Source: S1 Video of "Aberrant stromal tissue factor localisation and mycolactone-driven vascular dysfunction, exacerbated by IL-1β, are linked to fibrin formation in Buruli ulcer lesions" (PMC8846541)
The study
Buruli ulcer is a skin disease caused by Mycobacterium ulcerans and its toxin mycolactone. The authors examine vessels in patient skin biopsies and test in culture how mycolactone and inflammatory stimuli affect primary human endothelial cells, including their shape and the permeability of the cell layer.

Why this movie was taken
It is the untreated control in a set of five live-imaging movies; the others show cells given DMSO (solvent), mycolactone, IL-1β or LPS. The cells are primary human dermal microvascular endothelial cells (HDMECs), plated overnight in 24-well plates. Single panel, greyscale brightfield, no fluorescent marker, filmed in an incubator microscope (zenCELL Owl). The printed clock (red, lower right) runs from 00min to 23h:45min. The caption says one image every 30 min, but about 95 frames over this time suggests about 15 min; this is unsure. A ruler in µm at lower left appears to reach about 600 µm.

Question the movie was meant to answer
How do the shape, arrangement and behaviour of untreated endothelial cells look over about 24 h?

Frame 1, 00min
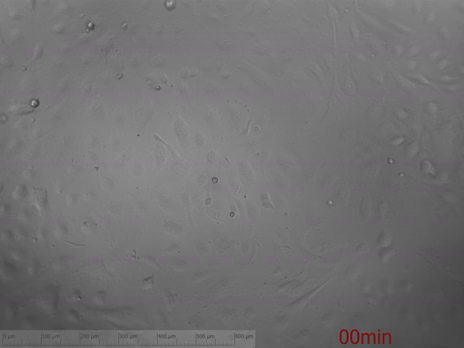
Human dermal microvascular endothelial cells line the skin's smallest vessels, where they form a sheet one cell thick that controls leakage into the tissue and keeps blood from clotting. In endothelia generally, VE-cadherin joins neighbours, cortical actin braces those junctions, and integrins anchor each cell to its matrix. The junctions are constantly remodelled, so cells can shift position without opening the barrier. Mycolactone blocks the Sec61 translocon, cutting off production of many secreted and membrane proteins, while IL-1β and LPS drive inflammatory activation, which often elongates endothelial cells and loosens their contacts. This untreated well shows how much change the cells make on their own.

After a night of attachment, most cells are well spread and so thin that they barely bend the light; oval nuclei with faint granular cytoplasm around them are often all that reveals a cell. Neighbours lie close together, probably as a near-confluent layer, but borders are too faint to confirm sealed junctions or rule out gaps. Shapes are mixed: broad, flat cells predominate, with some spindle-shaped cells and long, thin processes among them. The few small, round, refractile bodies could be loosely attached, dying or dividing cells, or debris; later frames may distinguish these.

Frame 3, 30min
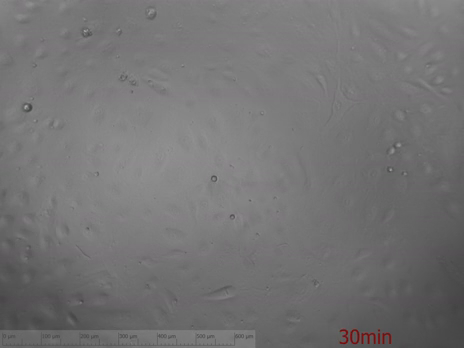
The untreated cells are already dividing and remodelling within half an hour, while the layer stays well spread. On the right side, a bright, elongated cell plumps up by 15 min and is a touching pair by 30 min, as expected when a cell rounds and then cleaves. On the left, another raised, oval cell gives way to two side-by-side outlines over the same interval. Chromosomes are not resolved, so mitosis is probable rather than proven. Two small refractile bodies beside the right-hand pair were there from the start and are more likely debris or dead cells than products of that cell.

Near the upper right, a cell at the end of a long process shows its nucleus and several branching arms more clearly, but the nucleus was already in that place at 00min, so movement along the process is not shown. A slender spindle cell in the lower layer shortened by 15 min and could no longer be picked out by 30 min; it may have flattened.

Two small round bodies in the centre barely moved or changed, which favours debris or dead cells. The centre's lower contrast probably includes a focus shift, so fainter cells there do not show that cells were lost or that the barrier tightened.

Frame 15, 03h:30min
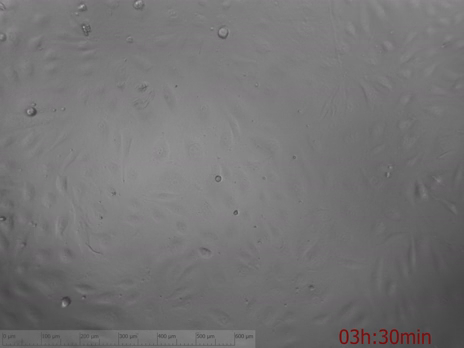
The untreated layer keeps rearranging and dividing without visibly retracting: most cells stay flat and closely spaced while neighbours change position and outline. The branched cell near the upper right keeps its nucleus in place until about 3h but is no longer distinct by 3h30, when fine ridges fan out from the end of the long process; it may have spread, or a neighbour may have moved over it. Toward the lower right, more cells look elongated and locally parallel, probably from crowding and shared migration, although focus affects how sharply they show.

The touching pair on the right re-spreads within 15 minutes, leaving two flat outlines in its place by 45 min, which completes the rounding, splitting and flattening expected of mitosis. In the upper right, a single bright cell at 1h45 is a pair at 2h and two elongated, flatter cells by 2h15. Daughters here probably re-adhere through integrins within a quarter of an hour.

A round body about 28 µm wide stands out near the top at 3h30. A duller raised body lay about 70 µm away at the field edge at 3h, so this may be a loose cell that moved, or a cell that has just rounded up. The two central bodies end within about 15 µm of where they lay at 30 min, which still favours debris or dead cells.

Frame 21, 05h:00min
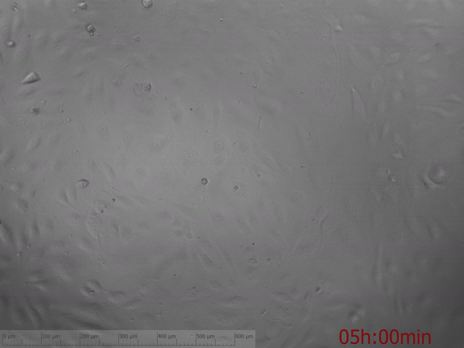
The untreated layer is probably proliferating as well as rearranging. Near the lower-left edge, two cells round up abruptly by 3h45 where flat cells lay 15 minutes earlier. One lengthens by 4h with a line across it, the other looks split and fainter, and both sites hold only flat cells by 4h15. A round cell just below them becomes two-lobed at 3h45, then flattens. Another rounds up closer to the centre at 4h15, looks internally divided at 4h30 and is no longer rounded by 5h. Rounding, splitting and re-spreading within about 30 to 45 minutes fits mitosis better than death, although chromosomes are not resolved. In dividing cells generally, adhesions loosen and cortical actomyosin rounds the cell, then daughters re-adhere through integrins.

A cell already dead or detached probably breaks down beside them: a refractile sphere about 30 µm wide, present on the left since the start, is suddenly a small, dull clump by 5h, as if its membrane had failed.

No lasting gap is visible around these sites, though junctions cannot be seen. On the right, a round, domed cell forms by 5h with a neighbour curving around its edge; its nature is still ambiguous. The lower central body has drifted about 60 µm since 3h30 and faded, so it is only loosely held.

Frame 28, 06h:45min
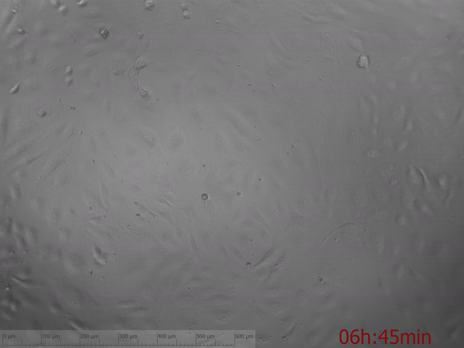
Cell division continues in the untreated layer, now at many scattered sites and still without lasting gaps. In the lower left, a tapered, flat cell at 6h15 is a sphere by 6h30, then a notched, lengthening body by 6h45. Farther in, an oval cell at 5h15 gives way to two side-by-side outlines by 5h30, and toward the left edge a bright pair at 6h fades into flat outlines by 6h15. On the right, an oval cell at 6h15 is a bright touching pair at 6h30 and flat by 6h45; in the upper left, an oval body at 6h30 is a pair by 6h45. This repeated sequence strengthens the case for mitosis: cortical actomyosin probably rounds each cell, and the daughters re-spread among neighbours. A cell newly rounded in the upper right could be entering division, but its fate is not yet visible.

The domed cell on the right behaves differently. It stays round and raised throughout, while the neighbour that had curved around it thins into a ridge and, from about 6h15, swings away from it. The dome's persistence without a split argues against mitosis, and the ridge is probably a living cell contracting or crawling past it.

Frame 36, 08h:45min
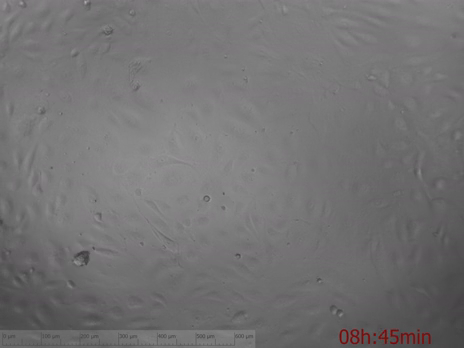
The untreated layer keeps dividing, and the cell that had rounded in the upper right now has a visible outcome: it becomes two adjoining, lengthening bodies by 7h and is flat by 7h15. Three cells round up close together on the left at 7h; one is a conspicuous pair by 7h15 and flat by 7h30. A raised cell near the lower-left edge at 7h30 is a bright pair at 7h45 and has largely flattened by 8h. This speed supports mitosis followed by re-adhesion of the daughters, probably with junctions re-forming as they spread. A sphere near the lower right at 8h30 is a pair by 8h45. No lasting gap is evident among the neighbours.

A cell below the centre takes longer. It is domed with a dark bar inside it at 7h30, stays raised to 8h, appears as two unequal rounded parts at 8h15 and is flat by 8h30, so a slower division is likely. Slender spindle cells persist among broad ones. In the upper left, a granular clump stays tied to a loop of thin strands that shortens from about 80 to 60 µm, perhaps cell remains or retraction fibres tugged by neighbours.

A dark, rough body in the lower left at 8h45 appears where a flat, domed cell lay 15 minutes earlier. That cell may have contracted or begun blebbing, but a settled clump is possible.

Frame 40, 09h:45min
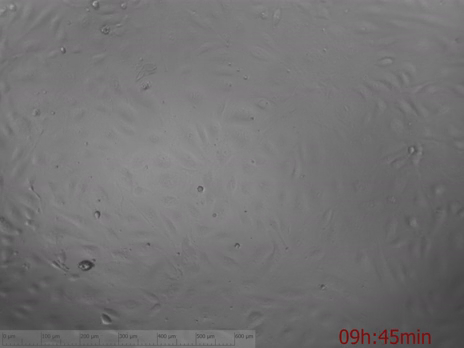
One cell in the untreated layer is now probably dying: the dark body in the lower left is ragged and knobbly at 9h, then draws into a smaller, smoother, dense oval by 9h15, leaving fragments beside it. It has not split or re-spread by 9h45, unlike the dividing cells. This favours contraction, blebbing and condensation, as in apoptosis, over mitosis; its persistence also makes a passing clump less likely. In apoptosis generally, caspases activate ROCK1, which drives actomyosin contraction and blebbing, but no marker confirms that here. Flat neighbours remain around it without an obvious widening gap, though a small breach could be missed.

Division continues: in the upper left, a raised cell becomes a touching pair by 9h15 and is gone by 9h30, and the pair near the lower right is gone by 9h, consistent with daughters re-spreading, although detachment is possible. On the right, a cell along a curved ridge shows two bright lobes at 9h30 and then a compact body only about 15 µm wide at 9h45, among slender neighbours. This could be local contraction, a division seen unevenly or a shed cell fragment.

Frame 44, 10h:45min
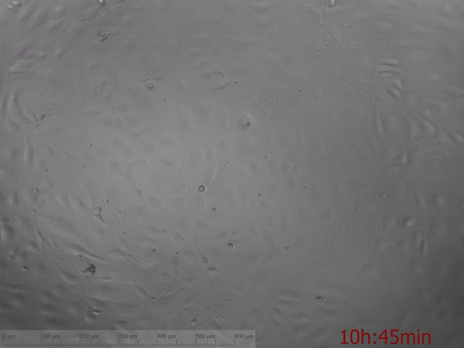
The dying cell in the lower left now appears to be breaking down: its dense body stays compact until 10h15, then abruptly becomes a pale, bubbly mass with dark fragments by 10h30 and a smaller, ragged remnant by 10h45. This strengthens the case for death. Probably its membrane is failing after apoptosis (secondary necrosis), as happens when phagocytes are absent (PMC8720079), though without a viability dye that is a guess. Long, flat cells lie close beside the remnant, and no widening breach is evident; they may be closing in around it.

Another cell begins to change above the centre. Spread and marked by one dark granule at 9h45, it draws up by 10h45 into a rounded dome about 35 µm wide, which does not divide; it may be losing its hold on the matrix.

Division continues elsewhere. Near the bottom left, an oval cell at 9h45 is two touching spheres at 10h and has flattened by 10h15. Paired outlines appear on the left at 10h15 and right of centre at 10h30, each gone a frame later, as expected if daughters re-spread quickly.

On the right, the small compact body shrinks by 10h15 and is gone by 10h30, leaving flat outlines, so it probably lifted off or was a fragment, though re-spreading is possible.

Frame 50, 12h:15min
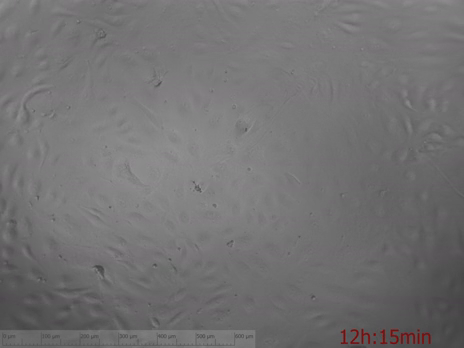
The untreated layer is still turning over, with divisions, local contractions and handling of dead cells side by side. Near the bottom left, an oval cell at 11h15 is a touching pair by 11h30 and has flattened by 11h45, again fitting mitosis. Two cells farther up are raised at 11h and flat by 11h15; neither visibly splits, though a fast division could be missed.

The upper central body, a smooth sphere until 11h, abruptly turns ragged by 11h15 as an elongated cell outline appears against it, and is a fragmented clump by 12h15. It was probably a dead cell or large cell fragment that collapsed, perhaps pulled apart or partly engulfed by that neighbour, though uptake is not resolved. The lower-left remnant no longer shrinks clearly; it shifts about 25 to 30 µm and draws into a tailed wedge, as if moving neighbours were tugging it. The dome above the centre stays raised for the whole interval without splitting or re-spreading, which makes simple contraction less likely and early death more so.

In the upper left, the long-lived granular clump closes up with its loop of strands by 11h45, making a compact body with radiating spikes. This is probably contraction of a cell still anchored at those points, or remains being gathered by one. Surrounding cells show no obvious widening gap.

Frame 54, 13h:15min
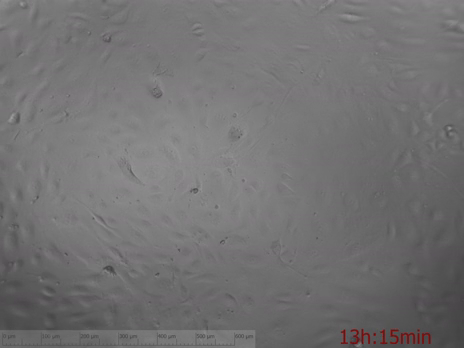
The untreated layer keeps dividing and turning over. The spiky body in the upper left is now coming off its anchors: it is a small knot beneath the spikes at 12h45, then a larger, rounded mass by 13h, still there at 13h15 about 30 µm from where it was compact. The spikes stay behind, probably as retraction fibres held by adhesions while actomyosin pulls the body away. Rounding could lead to division, detachment or death.

The dome above the centre turns mottled, with several dark granules inside it by 12h45 to 13h, about two and a half hours after it rounded up. This internal change without shrinkage into a dense ball suggests a slower, vacuolating death, though no marker shows it.

A round cell near the top at 12h45 is a paired outline by 13h15, and a bright pair in the lower right at 13h is flat by 13h15, both fitting mitosis. The refractile cluster on the right persists from 12h30, so blebbing or loose cells are possible.

Left of centre, a cell narrows into a broad end and a tapering tail but does not advance, so retraction is more likely than migration. The lower-left remnant shifts another 25 µm or so, and the small central clump compacts; neighbours may be moving both. No lasting gap is evident.

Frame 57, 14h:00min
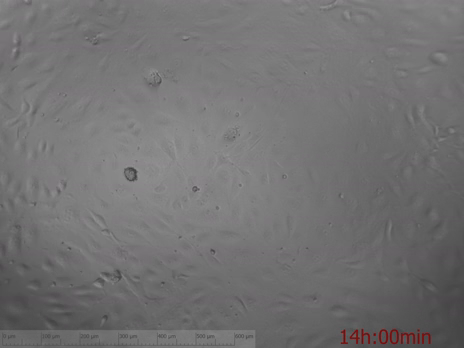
A second cell in the untreated layer is now probably dying. Left of centre, the tapering cell bends and shortens from 13h30 to 13h45, then by 14h is a dark, knobbly ball about 35 to 40 µm wide. Slow withdrawal followed by fast collapse fits actomyosin contraction and blebbing, much like the earlier death in the lower left, though mitotic rounding is not excluded until its fate shows. The spiky cell's body swings back toward its spikes and broadens into a wrinkled dome about 45 µm wide, which suggests a weakly tethered, blebbing cell and makes division less likely. The mottled cell above the centre becomes a rounded patch full of granules, probably vacuoles or remnants of a failing cytoplasm.

Division still accompanies these losses. Near the left edge, an oval cell at 13h30 is a pair by 13h45 and no longer raised by 14h; a sphere beside it at 13h45 is notched and lengthening by 14h. A pale body next to the lower-left remnant at 13h45 looks two-part by 14h, possibly a neighbour dividing. The flat layer shows no obvious widening gap.

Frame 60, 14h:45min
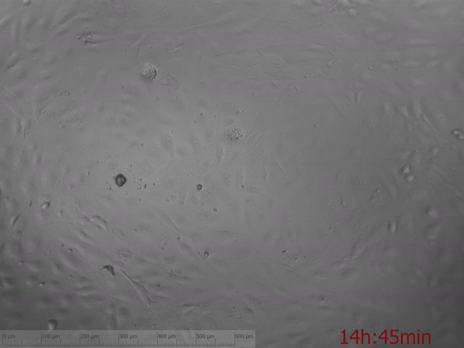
The second dying cell in the untreated layer now follows the same course as the first: the dark ball left of centre sheds fragments by 14h15, then shrinks from about 35 to 28 µm and becomes denser by 14h45, without splitting or re-spreading. This makes mitotic rounding unlikely and fits apoptotic blebbing and condensation. The body drifts about 30 µm while fragments trail behind, so it has probably lost firm anchorage. The formerly spiky cell becomes a smoother, rounder body and shifts about 20 µm from its old attachment site, consistent with further detachment.

Division continues beside these losses. Near the lower right, an oval cell at 14h is a pair by 14h15 and flat by 14h30; farther up on the right, a rounded cell at 14h30 becomes a touching pair by 14h45. The notched cell near the left edge and the two-part body beside the lower-left remnant both flatten by 14h15, supporting division there too. The remnant shifts another 25 µm or so. No lasting gap is evident, so re-spreading neighbours are probably filling vacated space.

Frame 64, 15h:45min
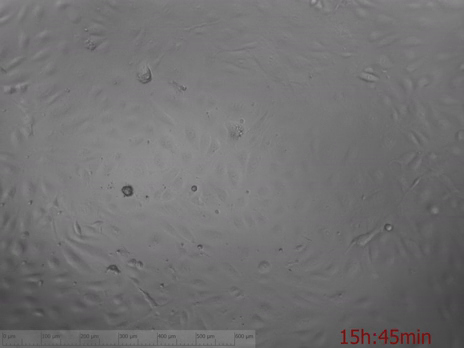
The untreated layer goes on dividing while its dead cells persist and are carried about. In the upper left, an oval cell at 15h30 is a side-by-side pair by 15h45. The touching pair on the right is gone by 15h, and a stacked pair near the bottom at 15h is flat by 15h15, as re-spreading daughters would be. A domed cell beside the lower-left remnant at 15h30 is two-lobed by 15h45, which could be division or blebbing.

The second dying cell stays dense and about 28 µm wide, drifting another 30 µm or so amid its fragments, so it has condensed but not yet ruptured as the first did. The formerly spiky cell becomes teardrop-shaped, perhaps pulled by a remaining tether.

In the lower right, an oval cell neither splits nor flattens: by 15h45 it is a smooth sphere about 20 µm across beside a raised, tapering neighbour. Such persistence suggests death or detachment, though delayed mitosis remains possible. No lasting gap is evident.

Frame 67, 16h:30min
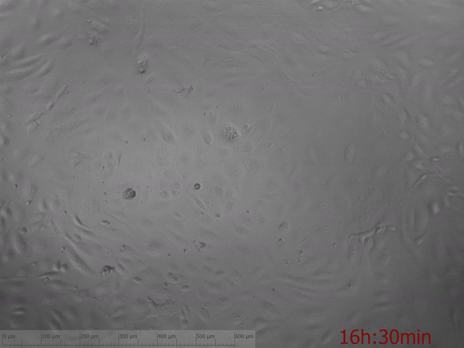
Two compact cells in the untreated layer now break down within about half an hour, while their neighbours keep dividing. The second dying cell, left of centre, is a dense ball at 16h, pushes out a large pale blister by 16h15, then becomes a paler, mottled body by 16h30. As in the first death, its membrane is probably failing after condensation, letting water in and contents out. In a healthy vessel, blood flow and phagocytes would help clear such remains; here they linger. In the lower right, the smooth sphere turns ragged at 16h15 and is a string of fragments against its tapering neighbour by 16h30, which argues against delayed mitosis.

The formerly spiky cell, in contrast, stays raised: it draws in slightly, shows a dark bead at its lower end and shifts about 20 µm toward a long process above it, while its abandoned spikes shrink into a separate branched fragment. Below the lower-left remnant, a long spindle cell abruptly bends into a thin, branched body between 16h15 and 16h30, probably losing some of its adhesions.

The two-lobed cell beside the remnant is flat by 16h, favouring division over blebbing. A new pair near the centre at 16h15 flattens by 16h30, and a raised cell toward the lower-left edge becomes two-lobed. No lasting gap is evident.

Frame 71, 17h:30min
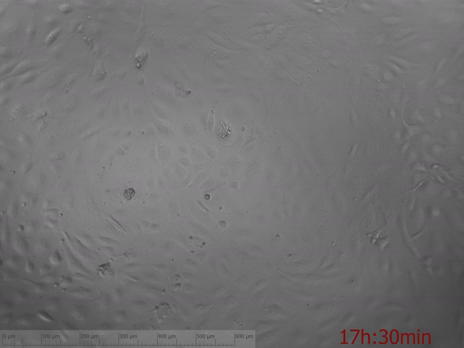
The untreated layer keeps turning over, and its dead cells now disintegrate at different rates. The second dying cell, left of centre, stays mottled and has stopped drifting, so it is probably caught on its neighbours after rupture. The lower-left remnant remains compact until about 17h15, then loosens into a paler, ragged mass by 17h30. The granule-filled cell above the centre loses its rounded outline and becomes a patch of loose, bright grains, probably because its membrane has failed and moving neighbours pull the contents apart; it never passed through a dense ball, unlike the other deaths. The smaller central body nearby stays compact and smooth.

In the lower right, the tapering cell beside the fragments draws in from roughly 120 to 50 µm and is a star-shaped cluster by 17h30. This fits actomyosin contraction around remaining adhesions, possibly early death. Near the bottom, the spindle cell that had bent and branched gathers further into a knobbly mass, making death the likelier outcome.

Division probably continues: the two-lobed cell near the lower-left edge flattens by 17h, and a pair near the centre at 17h is gone by 17h15. No lasting gap is evident.

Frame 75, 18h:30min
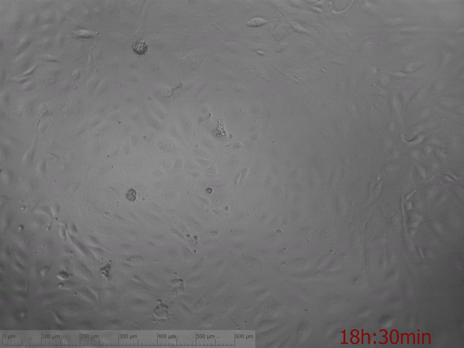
A raised cell in the untreated layer that has been losing its anchorage for hours now collapses. In the upper left, the formerly spiky cell, by now wedge-shaped beneath a long, thin process, draws up into a plump oval by 18h, then a dark, knobbly ball about 40 µm wide by 18h15, and neither splits nor re-spreads by 18h30. This repeats the contraction and blebbing of the two earlier deaths and makes it probably the third, though unusually slow mitosis is not yet excluded. Since it first came off its spikes at about 13h, detachment preceded this collapse by some five hours, as would be expected if poor adhesion helped cause the death, but that link is a guess.

The lower-right star-shaped cluster persists at 17h45 but is gone by 18h. Such abrupt loss fits detachment or fast re-spreading, so early death remains unproven there. The second dying cell's body, left of centre, stays almost still and about 30 µm wide, while the lower-left remnant broadens, then becomes a compact wedge again by 18h30, perhaps shedding loose material or reshaped by neighbours.

Division probably continues: a side-by-side pair on the left at 17h45 has flattened by 18h. A cell newly raised in the lower left at 18h30 has an open fate. No lasting gap is evident.

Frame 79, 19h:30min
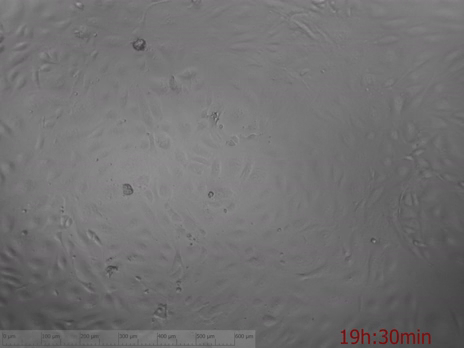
A third cell in the untreated layer is now following the death sequence seen twice before. In the upper left, the knobbly ball shrinks from about 40 to 35 µm and becomes darker and more compact by 19h30. It neither splits nor re-spreads more than an hour after collapsing, so slow mitosis is now unlikely and apoptotic condensation is the better reading.

Division continues beside it. Near the top, an oval cell at 18h30 is a touching pair by 18h45 and flat by 19h. In the lower left, a raised spindle at 19h shortens into a compact, two-lobed body by 19h15 and has a line across it by 19h30, probably a cleavage boundary. The cell newly raised there earlier stretches into an arc with two thick ends, then flattens by 19h30, as separating daughters might, though simple re-spreading is possible.

The loose grains above the centre and the lower-left remnant shift and change outline, probably moved by neighbours. In the lower right, a raised, oval cell at 19h is a small, bright sphere by 19h15 and smaller still by 19h30, more like a shrinking or detaching cell than a dividing one. No lasting gap is evident.

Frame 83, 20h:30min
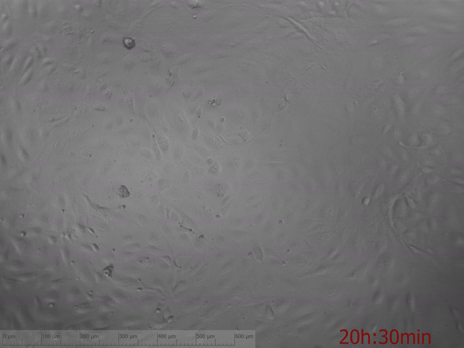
The untreated layer is still dividing, and the cell with a line across it in the lower left bears out the reading of cleavage: it becomes two slender bodies end to end by 19h45, which stay narrow and apart rather than rounding up again. A paired outline to its left at 19h30 flattens by 19h45, another pair above the lower-left remnant at 20h is gone by 20h15, and a touching pair sits near the centre at 20h30. A cell on the right is newly plump, perhaps entering mitosis.

The smooth, dark central body, present since the start, finally disappears: it loses its dark rim from 19h45 and by 20h15 is a few granules lying over the nuclear region of a spread cell. That cell has probably engulfed and is breaking it down, though lysis on the cell's surface would look similar.

The third dying cell condenses slightly and becomes smoother, drifting about 25 µm without rupturing. The knobbly mass near the bottom loosens from 19h45 into a paler cluster with a few dark fragments by 20h30 but remains in place, as dead or dying material would.

Below the second dead body, a spread cell narrows by 20h30 and extends a thin process to a small round fragment. It may be tugging or engulfing it, or simply retracting. No lasting gap is evident.

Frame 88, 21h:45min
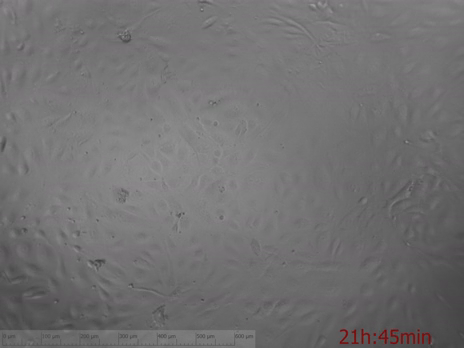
The third dying cell in the untreated layer has now ruptured. In the upper left it remains a smooth, dense ball until 20h45, puts out a pale blister and turns bubbly by 21h, then sinks into a ragged, granular remnant. Breakdown follows the initial collapse by 1.75 to 2.75 hours in all three cells, which fits condensation followed by membrane failure, probably secondary necrosis. The second dead body, left of centre, loosens into a paler granular patch, while the lower-left remnant shifts about 30 µm.

The narrowed cell below the second body re-flattens by 21h, so it was not dying; uptake of the fragment remains unproven. On the right, a long, curved cell pulls in from roughly 180 to 110 µm by 21h30, leaving a faint track where its tail lay, which fits adhesion release and actomyosin contraction. The slender daughters in the lower left flatten by 21h. A cell in the lower left at 21h15 and one near the centre at 21h30 rise and flatten again without a visible split. The plump cell on the right has not divided, so it was probably not entering mitosis.

The knobbly mass near the bottom persists as a rough cluster. No lasting gap is evident.

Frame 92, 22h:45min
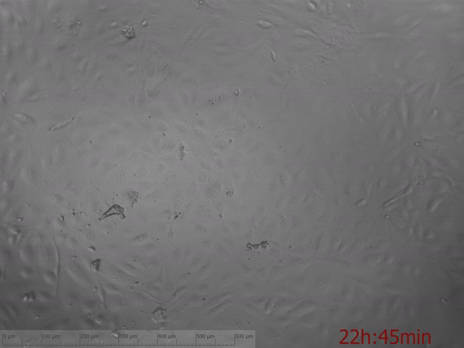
Three cells in the untreated layer now collapse within about half an hour, in a way unlike the dark-ball deaths. Just below the second dead body, an area that held only flat cells becomes a ragged, knobbly mass about 85 µm wide by 22h15, with beaded strands trailing from it. It then draws into a smoother, arched outline about 70 µm wide by 22h45. Near the lower centre, a faint cell becomes dark and branched by 22h, then a lumpy strand. Near the bottom left, another becomes a beaded, ragged body at 22h15, joined by a strand to the old knobbly mass, and seems to draw into a dark lump at the field's lower edge by 22h30.

The strands are probably retraction fibres, with adhesions still holding while actomyosin pulls the cells in. Early death is likely but unproven. The clustering in time may be chance or shared stress.

Near the centre, an oval cell at 22h30 is a ragged, elongated body at 22h45; because it had just rounded, division is as likely as collapse. A stacked pair near the left edge at 22h30 is flattening by 22h45, and a cell rounded in the lower left becomes lobed. Beside them, a spindle narrows to a process about 150 µm long. No lasting gap is evident.

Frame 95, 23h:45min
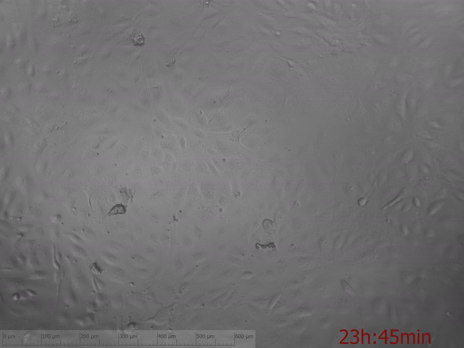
Most of the untreated layer ends the day flat and closely spaced, but its collapsing cells have not recovered. Below the second dead body, the arched cell draws from about 65 to 45 µm into a dense teardrop by 23h45, probably as actomyosin contraction overcomes its adhesions, making death likelier. The lower-central strand stays lumpy and shifts about 20 µm; the round outline beside it at 23h45 could be a blister or a rounding neighbour.

Near the centre, the ragged body gives way to two small cells end to end at 23h, which move apart by 23h15, so it was a dividing cell whose daughters are re-spreading. A cell in the upper left abruptly rises by 23h, becomes branched by 23h15 and is no longer raised by 23h45, probably retracting and re-spreading. The lobed lower-left cell persists for an hour, so ordinary division is doubtful there. On the right, a tailed cell rounds up, its fate unseen.

The control's baseline therefore includes mixed shapes, continual rearrangement, probable divisions and scattered deaths. No lasting gap is evident, but junctions and permeability remain untested here.

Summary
Untreated dermal microvascular endothelial cells keep a flat layer while they divide, rearrange and occasionally die. At 00min most cells are thin, broad and closely spaced, with some spindle-shaped cells among them. From the first half hour onward, scattered cells round up, become paired outlines and flatten, usually within 15 to 45 minutes. Roughly fifty such pairs can be picked out by eye. This is probably mitosis followed by integrin-based re-spreading.

Three cells collapse into dark, knobbly balls at 8h45, 14h and 18h15, condense, then turn pale and bubbly at about 10h30, 16h15 and 21h. Apoptotic contraction followed by membrane failure probably explains this, though no marker confirms it. The third had been raised and coming off its anchors since about 13h. A fourth cell, above the centre, goes another way: it rounds up by 10h45, fills with granules by about 13h and falls apart into loose grains by 17h30. A spindle cell near the bottom retracts into a knobbly mass from 16h30. From 22h, three cells collapse with beaded or branched strands, and those that stay in view do not recover. Neighbours remain close and seem to carry remains about. No lasting gap is evident, but sealed junctions cannot be seen.

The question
Untreated cells look mostly flat, broad and closely packed for 24 h, with a minority of spindle-shaped cells and local parallel alignment. They migrate, contract, probably divide and occasionally die, without layer-wide elongation or retraction. The movie answers the question partly. Overall shape and arrangement are clear at 00min, 8h45, 14h and 23h45; the pairs at 30min and 8h45 show division, and 8h45, 14h and 18h30 show deaths. Focus and contrast hide many borders, so junctions, permeability and exact confluence remain unknown. One field cannot establish normal rates, and treatment effects need the companion movies. In related work, control cultures of these cells gained coverage over time with about 5% detached, whereas mycolactone elongated about half the cells by 24 h (PMC11801798).

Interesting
First, three dying cells follow similar courses, with 1.75 to 2.75 hours between collapse and rupture, and the first remnant lingers to 23h45. Clearance may be slow without phagocytes or flow. Yet a smaller dark body near the centre, present from the start, breaks into granules over a spread cell at about 20h15, which hints that endothelial cells can take up some remains. The sequence is well supported, its apoptotic cause only moderately, uptake weakly. Caspase-3/7 reporter, annexin V and propidium iodide imaging, with a pH-sensitive dye on dead cells, would test these.

Second, cells apparently keep dividing in a crowded layer, and pairs far outnumber visible deaths. Contact inhibition is probably incomplete, so the layer likely grows denser rather than merely replacing losses. Division is likely, a link to death only a guess. Labelled histones and VE-cadherin would show mitoses and whether junctions persist; tracking would show whether divisions follow nearby deaths.

Third, cells die or collapse in different styles: dense balls, a granule-filled dome, and strand-trailing collapse late on. How firmly each cell is anchored may decide which. Ageing medium is not needed for the last, since a similar branched collapse appears at 3h15 in the solvent-control movie. Confidence is low with so few cells. Replicate wells, ROCK inhibition and adhesion reporters would separate the causes.

